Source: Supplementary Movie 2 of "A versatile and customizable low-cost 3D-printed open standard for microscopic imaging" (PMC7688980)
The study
The authors build a modular 3D-printed microscope toolbox (UC2) and test it on several samples. One version is a small inverted bright-field microscope that works inside a cell-culture incubator.

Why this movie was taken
It is a long-term recording of primary human monocytes, isolated from the blood of healthy donors and cultured in a 35 mm dish with GM-CSF and M-CSF, which drive differentiation to macrophages. Imaging is label-free transmitted light (10x objective), shown in grey; there is no fluorescent marker. Conditions are 37 °C, about 100% humidity and 5% CO2. There is one panel, preceded by a title card. Images were taken at 1 per minute over about 7 days; the movie may not show every one. The printed clock gives days, hours and minutes, and reads 06d19h49m in the last frame. Scale bar 100 µm. The text does not explain the green strip along the bottom edge. Sideways drift and uneven illumination were corrected by software in the study's long-term recordings; some focus or position shifts may remain.

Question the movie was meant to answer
What happens to the size, shape and movement of the cells during a week in these conditions, if anything?

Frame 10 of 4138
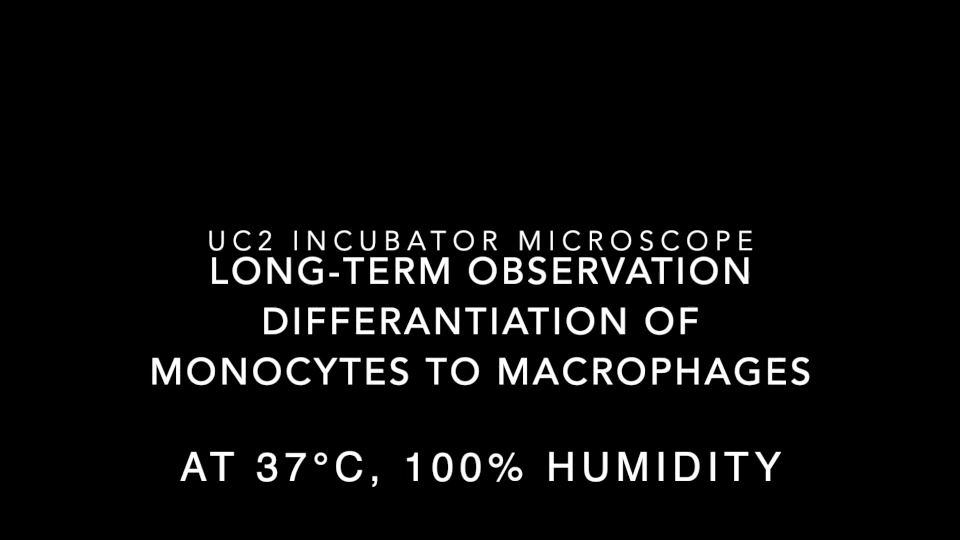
Primary human monocytes, taken from donor blood, are the cells under study. In the circulation they are known to be small, round cells, non-dividing for the most part, that carry receptors for the two growth factors supplied here. M-CSF signals through the receptor tyrosine kinase CSF1R and GM-CSF through a JAK2–STAT5-coupled receptor; together they keep monocytes alive, which would otherwise tend to die by apoptosis within days, and they drive the gene programme that makes macrophages. In other cultures, monocytes first stick to the dish through integrins, then over several days build up cytoplasm, lysosomes and an actin cytoskeleton that lets them spread, polarise and crawl.

The experiment asks whether size, shape and movement change in this way over about a week at 37 °C, with humidity and CO2 held steady so that medium volume and pH stay tolerable. Without a marker, transmitted light can report outline, thickness and motility, but it cannot by itself prove macrophage identity.

The cells' starting state is still unknown, because this frame is only the title card, naming the differentiation and the conditions. The first culture images must supply the baseline: how round, how attached and how mobile the monocytes are.

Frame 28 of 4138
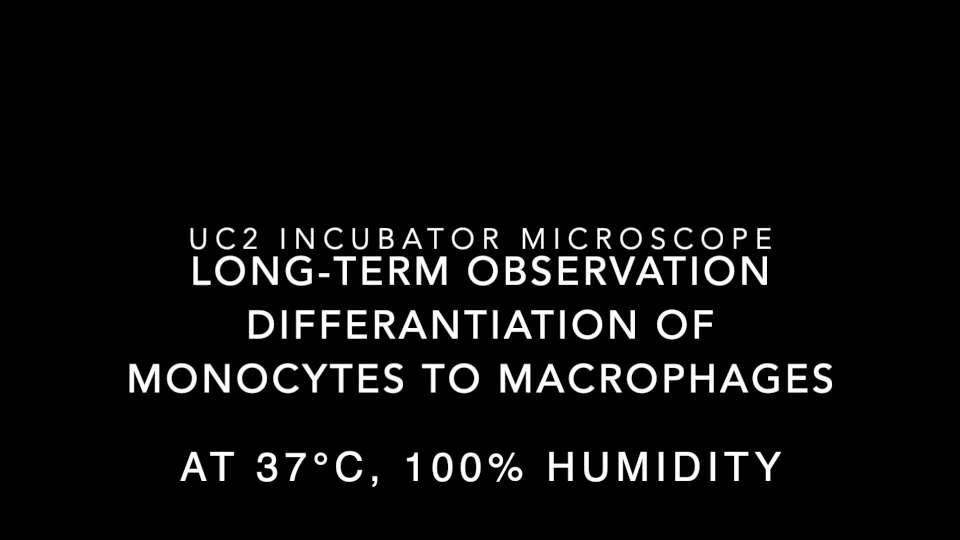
The monocytes have not come into view yet: this is still the title card, whose lettering merely enlarges, so nothing about their attachment, shape or movement can be read from this interval. No culture clock is running either, so these frames should not be counted as time in the growth factors.

What the cells have been through before the first image will matter for reading it. Isolation from blood and plating are known to perturb monocytes, and adhesion to plastic alone can switch on inflammatory and cytoskeletal genes within hours. Some early spreading or crawling could therefore reflect adhesion rather than M-CSF and GM-CSF signalling. Growth-factor-driven differentiation would more probably show as a slow, sustained gain in cell area and a lasting change in shape over days, and that is the distinction to test once cells appear.

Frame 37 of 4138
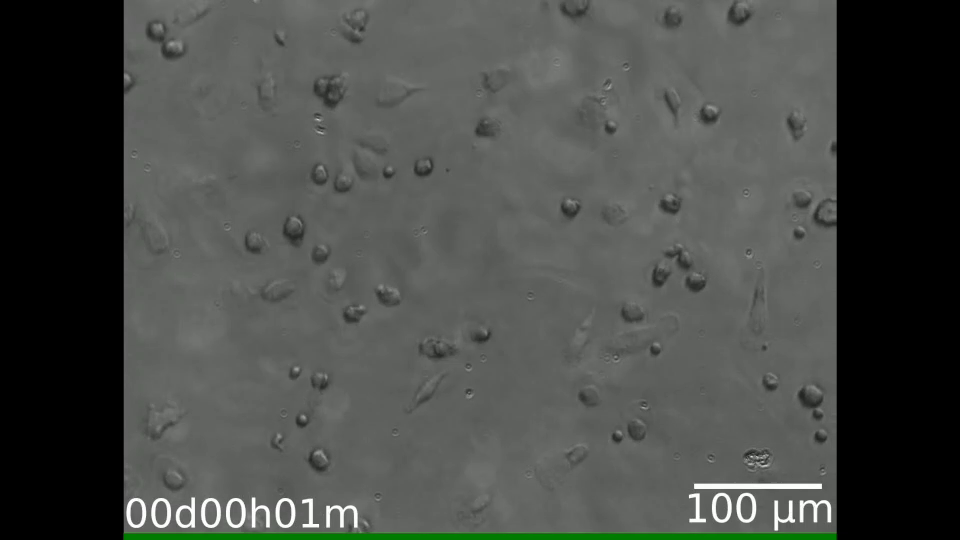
The monocytes start the recording as a mixed population, not a uniform field of round blood cells. At one minute on the clock, many are compact and thick, about 12 to 18 µm across, and stand out darkly because they refract strongly. Others have already flattened into faint spindles, teardrops or long sheets, some 40 to 60 µm long, with one tapering tail or broad thin edge. Such spreading needs integrin attachment and actin-driven protrusion, which take longer than a minute, so the clock probably starts well after plating. The earlier idea that early images would give an unspread baseline therefore needs correcting: adhesion, and perhaps differentiation, is already under way in part of the population.

The smallest round bodies, about 8 to 10 µm, may be residual lymphocytes or shrunken dying cells. The one granular, broken-looking clump belongs with the small rings scattered over the view, fixed dirt in the optics and not a cell. Polarised outlines suggest crawling, but movement cannot yet be judged.

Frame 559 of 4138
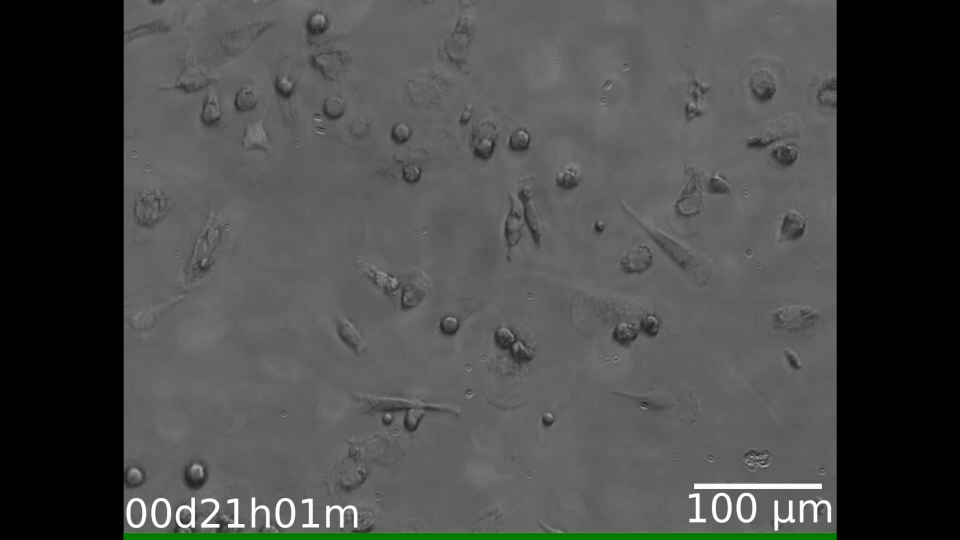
The monocytes are crawling actively, and more of them have flattened onto the dish. Over 21 hours neighbours rearrange relative to one another so completely that few can be matched between views. Part of the displacement is not crawling: the whole cell layer slides together by roughly 15–30 µm in the first few hours and jumps about 10 µm near 20h40m, so only changes between neighbours report motility.

More cells are now spindles reaching about 80–95 µm, one near 150 µm at 18h46m, some with drawn-out tails, or granular discs about 25–30 µm wide with thin, uneven borders. Probably actin pushes the front outward while integrin contacts hold the rear until myosin contraction pulls it free. Many compact cells remain, some pressed against flat neighbours, so the response is uneven. Sharper focus after that jump now reveals thin margins and granules better, so the true gain in spreading is uncertain.

A first-day shift like this fits adhesion as well as early M-CSF and GM-CSF action; only persistence and further growth would favour differentiation.

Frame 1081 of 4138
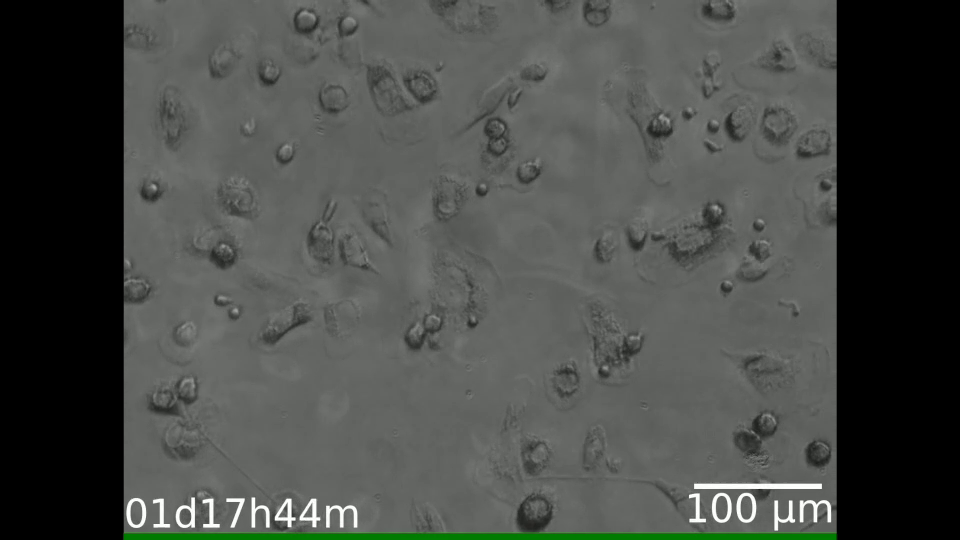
The monocyte-derived cells keep gaining area into the second day, and more of them now spread broadly instead of lying as spindles. Several reach about 50–75 µm across, with a granular centre, probably nucleus, organelles and vesicles, inside a thin, clear rim that looks like an actin-driven lamella. The share of the dish under cells rose from about 16% in the first ten hours to about 27% by 1d12h. This persistence makes differentiation under M-CSF and GM-CSF more likely, though it doesn't exclude continued adhesion-driven spreading.

The spindle shape looks more like a migratory state than an endpoint: one cell stretched to roughly 160 µm at about 1d10h, and hours later a fine, nearly straight thread lay in the same place. It is probably a tail or retraction fibre still stuck by integrins after the body pulled away.

Compact cells still dock against the broad ones, and 8–10 µm bodies seem more numerous, perhaps lymphocytes or dying cells. Docking alone doesn't show phagocytosis.

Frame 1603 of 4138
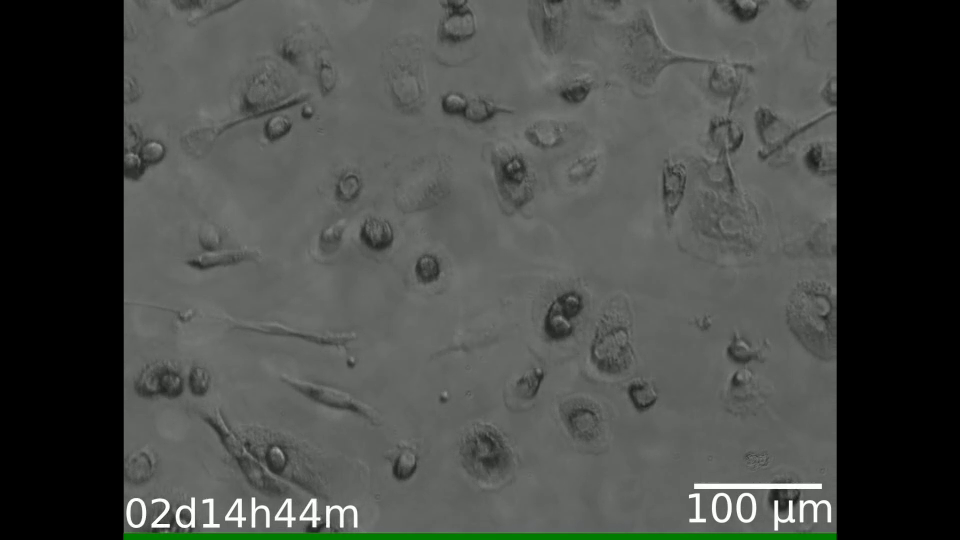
The monocyte-derived cells are splitting into a settled form and a stretched, migratory one, and probably switch between them. One broad granular cell kept nearly the same place for all 21 hours, though it threw out a long tail at about 1d21h and later drew it back in, as expected if strong integrin adhesion anchors the body while actin and myosin reshape its edge. Elsewhere, spindles appeared and vanished within hours; some now reach about 100 µm, with fine threads trailing further. Broad cells are still about 40–65 µm across and the share of the dish under cells has held near 30%, so spreading persists, which favours differentiation, but it has not clearly increased since yesterday.

The 8–10 µm bodies are now fewer, so the earlier rise was not lasting; they may have detached, drifted away or been eaten. Compact bodies stayed with one broad cell for many hours, which could be docking or slow engulfment.

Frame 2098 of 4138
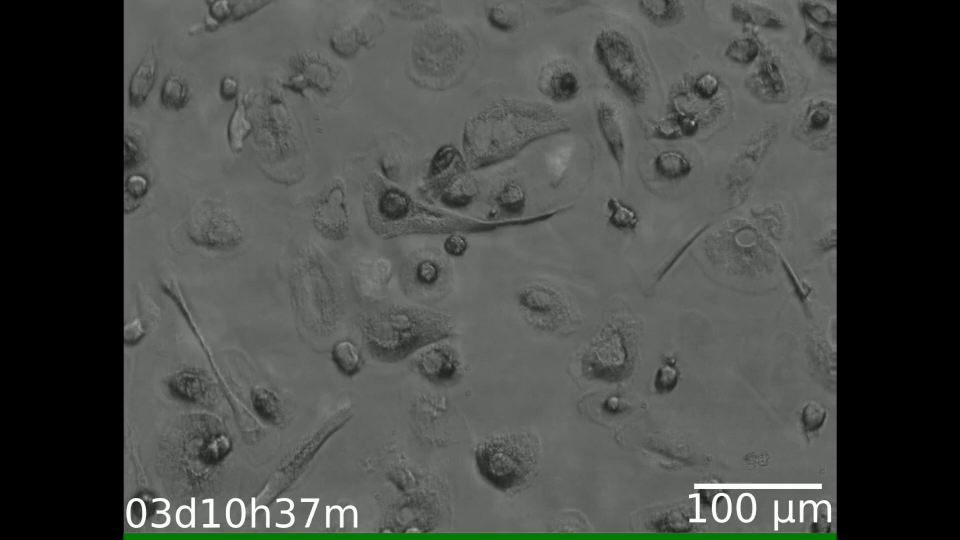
The monocyte-derived cells are growing again after yesterday's plateau: broad granular cells up to about 85 µm long now sit among 50–55 µm discs, and more of the population looks spread. Growth sustained into day four fits M-CSF- and GM-CSF-driven differentiation better than adhesion alone, although outlines cannot identify macrophages.

Stretching has also increased. One spindle lengthened from about 75 to 165 µm in six hours as its two ends moved apart, then was gone by 3d04h; probably protrusion pulled against adhesions that then released. Another stayed about 130 µm long for some seven hours, so not all spindles are brief. Meanwhile a broad cell shifted only slightly, and a domed cell with a thin skirt held its place throughout, consistent with firm adhesion.

From about 3d04h, broad and compact cells gathered into a changing cluster. Local attractants or chance contact could explain this; bodies overlapping broad cells do not establish engulfment or fusion.

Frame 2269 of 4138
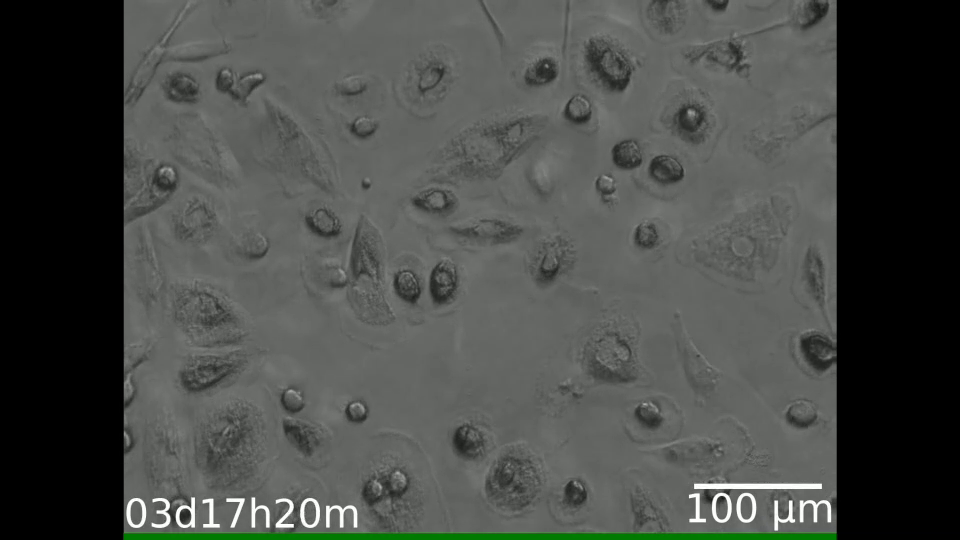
The cluster was temporary: its cells dispersed over these seven hours, so chance contact or a short-lived attractant fits better than fusion. The tailed cell, about 160 µm long, shortened by 3d12h51m, probably as myosin pulled its rear adhesions free. It then crawled some 90 µm away from the cluster and now tapers toward its rear behind a broad front. Compact neighbours spread into open dish, while the large cell above them stretched, then broadened again nearby.

Broad cells can also travel. One below the cluster crossed about 150 µm, roughly 0.4 µm/min, taking a fan shape on the way with its wide edge forward and a tapered rear. This suggests steady actin-driven protrusion with balanced adhesion turnover, and corrects my earlier split between settled broad cells and migratory spindles. Two other broad cells, one now polygonal, barely moved, so adhesion strength or polarity probably differs between cells.

Broad cells still reach about 80–90 µm without clear further growth. Two compact bodies have overlain one for hours and remain distinct, giving no evidence of digestion.

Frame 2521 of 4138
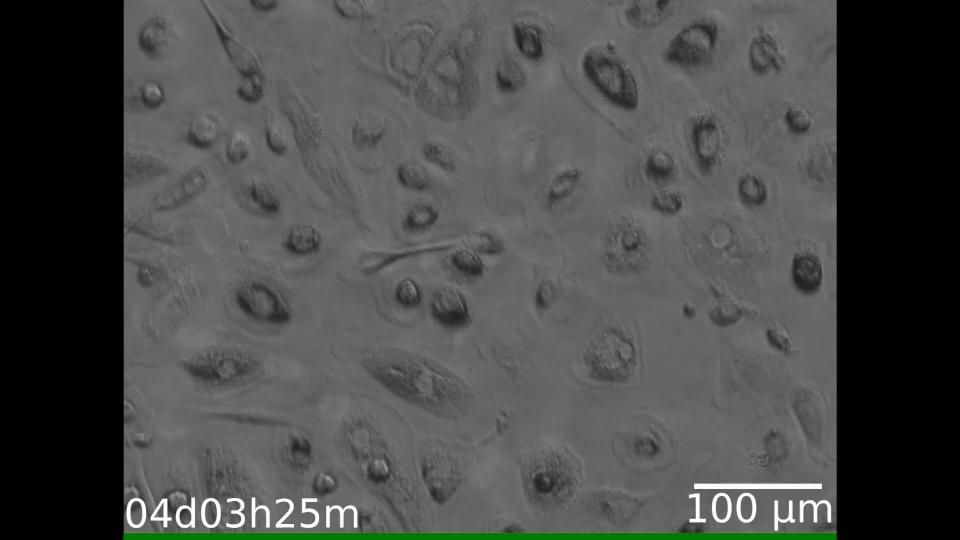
The monocyte-derived cells now alternate between running and settling. The cell that had lost its tail as the cluster broke up, now a fan, travelled about 115 µm further in some 3.4 hours, near 0.6 µm/min, then halted and rounded up by about midnight. It then stretched to roughly 85–90 µm along a new axis, with little net advance. Probably its front–rear polarity collapsed, and actin protrusion then reformed in a new direction.

A nearby spindle instead doubled to about 110 µm and stayed strung between its ends for nearly seven hours, probably because adhesions at both ends resisted myosin tension. The broad polygonal cell right of centre still held its place.

Above, a travelling broad cell, carrying two or three pale nucleus-like bodies, came to rest against a disc-shaped one. Their outlines remain separate, so this is contact, not fusion. From about 3d22h a thin, pale cell gripped a loose granular particle of 15–20 µm. Its process lengthened and carried the particle about 50 µm outward by 4d00h54m; then both came back. Gripping without visible uptake suggests adhesion rather than phagocytosis. The largest cells are no bigger than before: the size plateau holds while shape and movement keep changing.

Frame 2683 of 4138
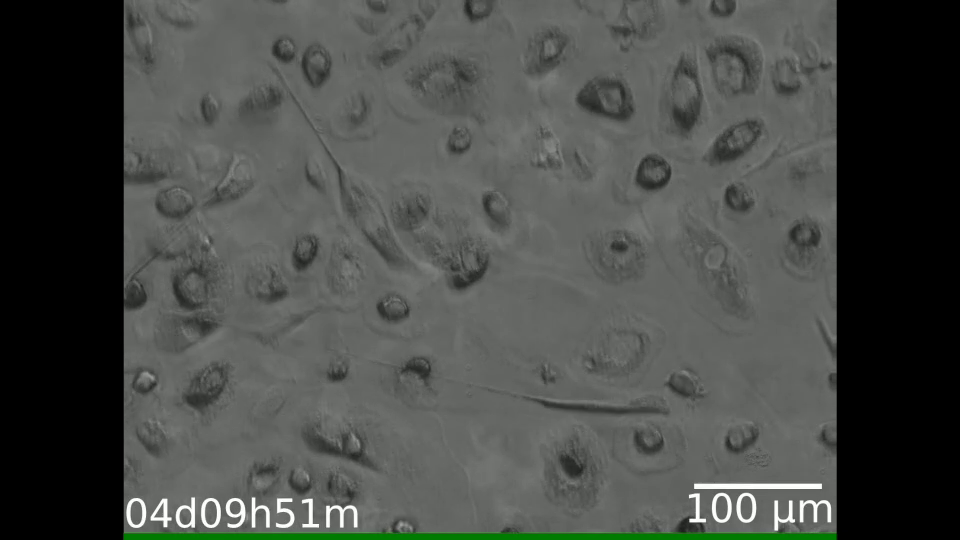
The former fan-shaped cell now pulls itself apart lengthwise: from about 85–90 µm it stretched to roughly 175 µm in 2.2 hours, then some 340 µm by 4d08h44m, as its two ends crawled in opposite directions. Actin-driven fronts probably competed while the middle thinned into a thread. One pale, nucleus-like body stayed with the upper part. By the end, the lower part is a tailed spindle about 120 µm long, with only a faint thread behind it. It may be a detached, nucleus-free fragment, but breakage is not proven, and an overlapped second cell remains possible. A single visible nucleus argues against division.

The earlier strung-out spindle was gone by 4d06h46m, probably by releasing one end. Up and left, another cell crept about 60 µm, drawing out a fine tail to a total of roughly 200 µm. The polygonal cell stayed put, and broad cells show no clear further growth, so remodelling rather than enlargement dominates.

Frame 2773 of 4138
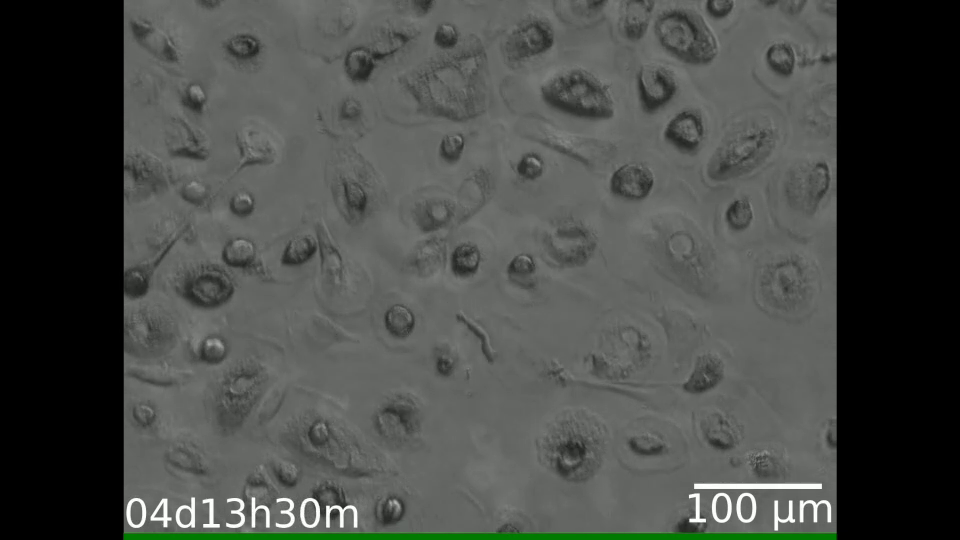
A monocyte-derived cell divides. At upper right, a spindle about 65 µm long between a teardrop-shaped and a broad cell rounded into a dark ball about 30–35 µm across by 4d11h49m. Within 17 minutes a furrow split it into two lobes; they stayed joined by a narrow bridge for about half an hour, then separated and began to flatten. Rounding, furrowing, bridging and separation are mitosis and cytokinesis, although chromosomes are not visible. In other cultures, a monocyte subset proliferates in response to M-CSF (PMC2688256).

Stretched cells also released. The 200 µm tailed cell lost most of its length within about an hour and became a disc of 50–60 µm, probably by myosin-driven recoil. The lower tailed spindle gathered into a granular teardrop trailing about 100 µm, its tail running to a loose granular particle. Its advance and thick body weaken my nucleus-free fragment idea, although no nucleus is clear. A straight thread in line with its tail reached a cell near the left edge, then faded by 4d12h56m; tail or intercellular bridge remains unresolved.

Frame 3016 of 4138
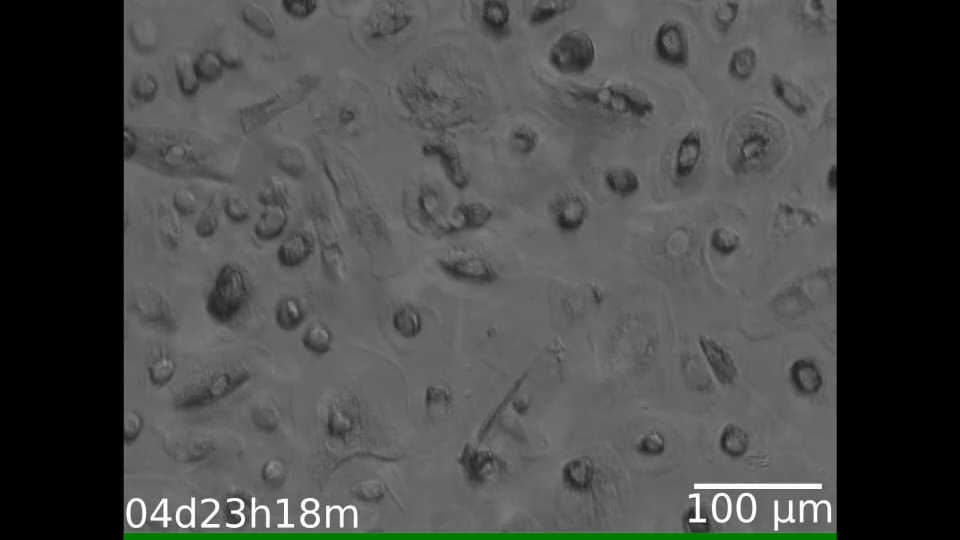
A second monocyte-derived cell divides: at upper left, a spread cell drew in from about 4d16h35m, was a ball about 30 µm across by 4d17h08m, and was cleft into two lobes 17 minutes later; by 4d18h two round daughters lay apart. Two divisions within six hours make a proliferating minority more likely than a single oddity.

Others are flattening further, so the size plateau may be giving way. The polygonal cell near the top centre kept its place but relaxed into a disc about 75–80 µm wide. In the left-hand group, a broad cell about 40–50 µm across spread into a very thin sheet, then lengthened to about 110–120 µm, probably as actin-driven lamellae advanced over firm adhesions. Greater area need not mean greater volume.

The trailing teardrop let go of its tail by 4d15h10m; a thread then stayed on the dish for several hours, as expected of a retraction fibre. The loose granular particle beside it persisted, and from about 4d19h a different cell below reached it with a process about 110 µm long.

At left, a dark cell withdrew its 60 µm tail, met a ring-shaped neighbour by 4d16h51m and stayed against it. They now look like one lobed mass; overlap, engulfment or fusion remains possible.

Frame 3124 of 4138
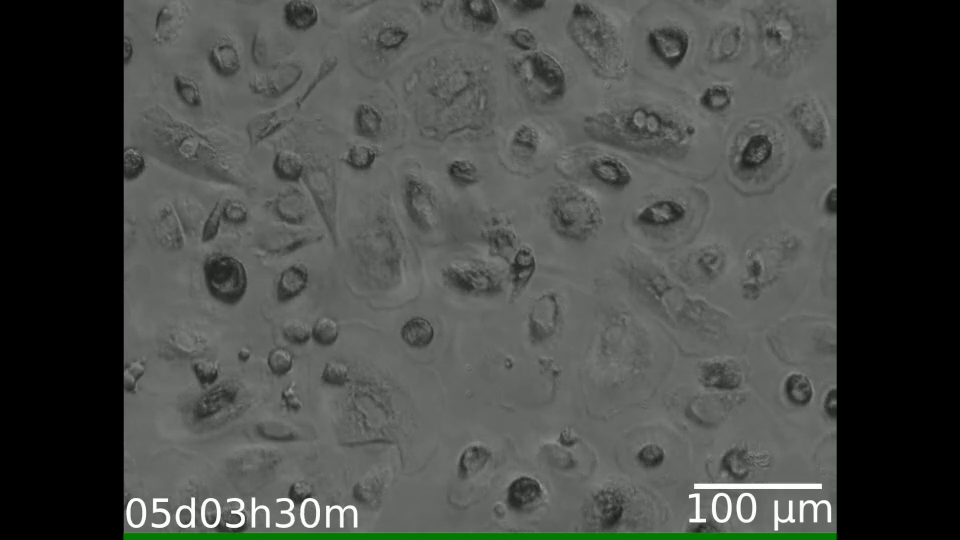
The monocyte-derived cells are converting crawling shapes back into spread ones. The process reaching the loose particle carried its cytoplasm outward, away from the cell below: its thick part slid about 45 µm toward the far end between about 5d00h08m and 5d00h59m. It then thinned to a thread, whose end met the foot of another cell, and was gone by 5d02h23m with the particle left behind. Directed transport along an anchored process could explain this, and transfer to the second cell is possible but not shown. The stretched sheet in the left-hand group also shortened and widened, whereas the pale cell at right elongated to about 105 µm. Near the centre, a compact cell flattened from about 30 to 42 µm, so spreading can take only hours.

A spindle at upper right broadened into an oval about 85–90 µm long, carrying two pale round bodies side by side throughout. It is probably binucleate, through fusion or failed cytokinesis, though vacuoles remain possible. At left, the lobed pair has become one smooth rounded outline, making engulfment or fusion more plausible but not proven.

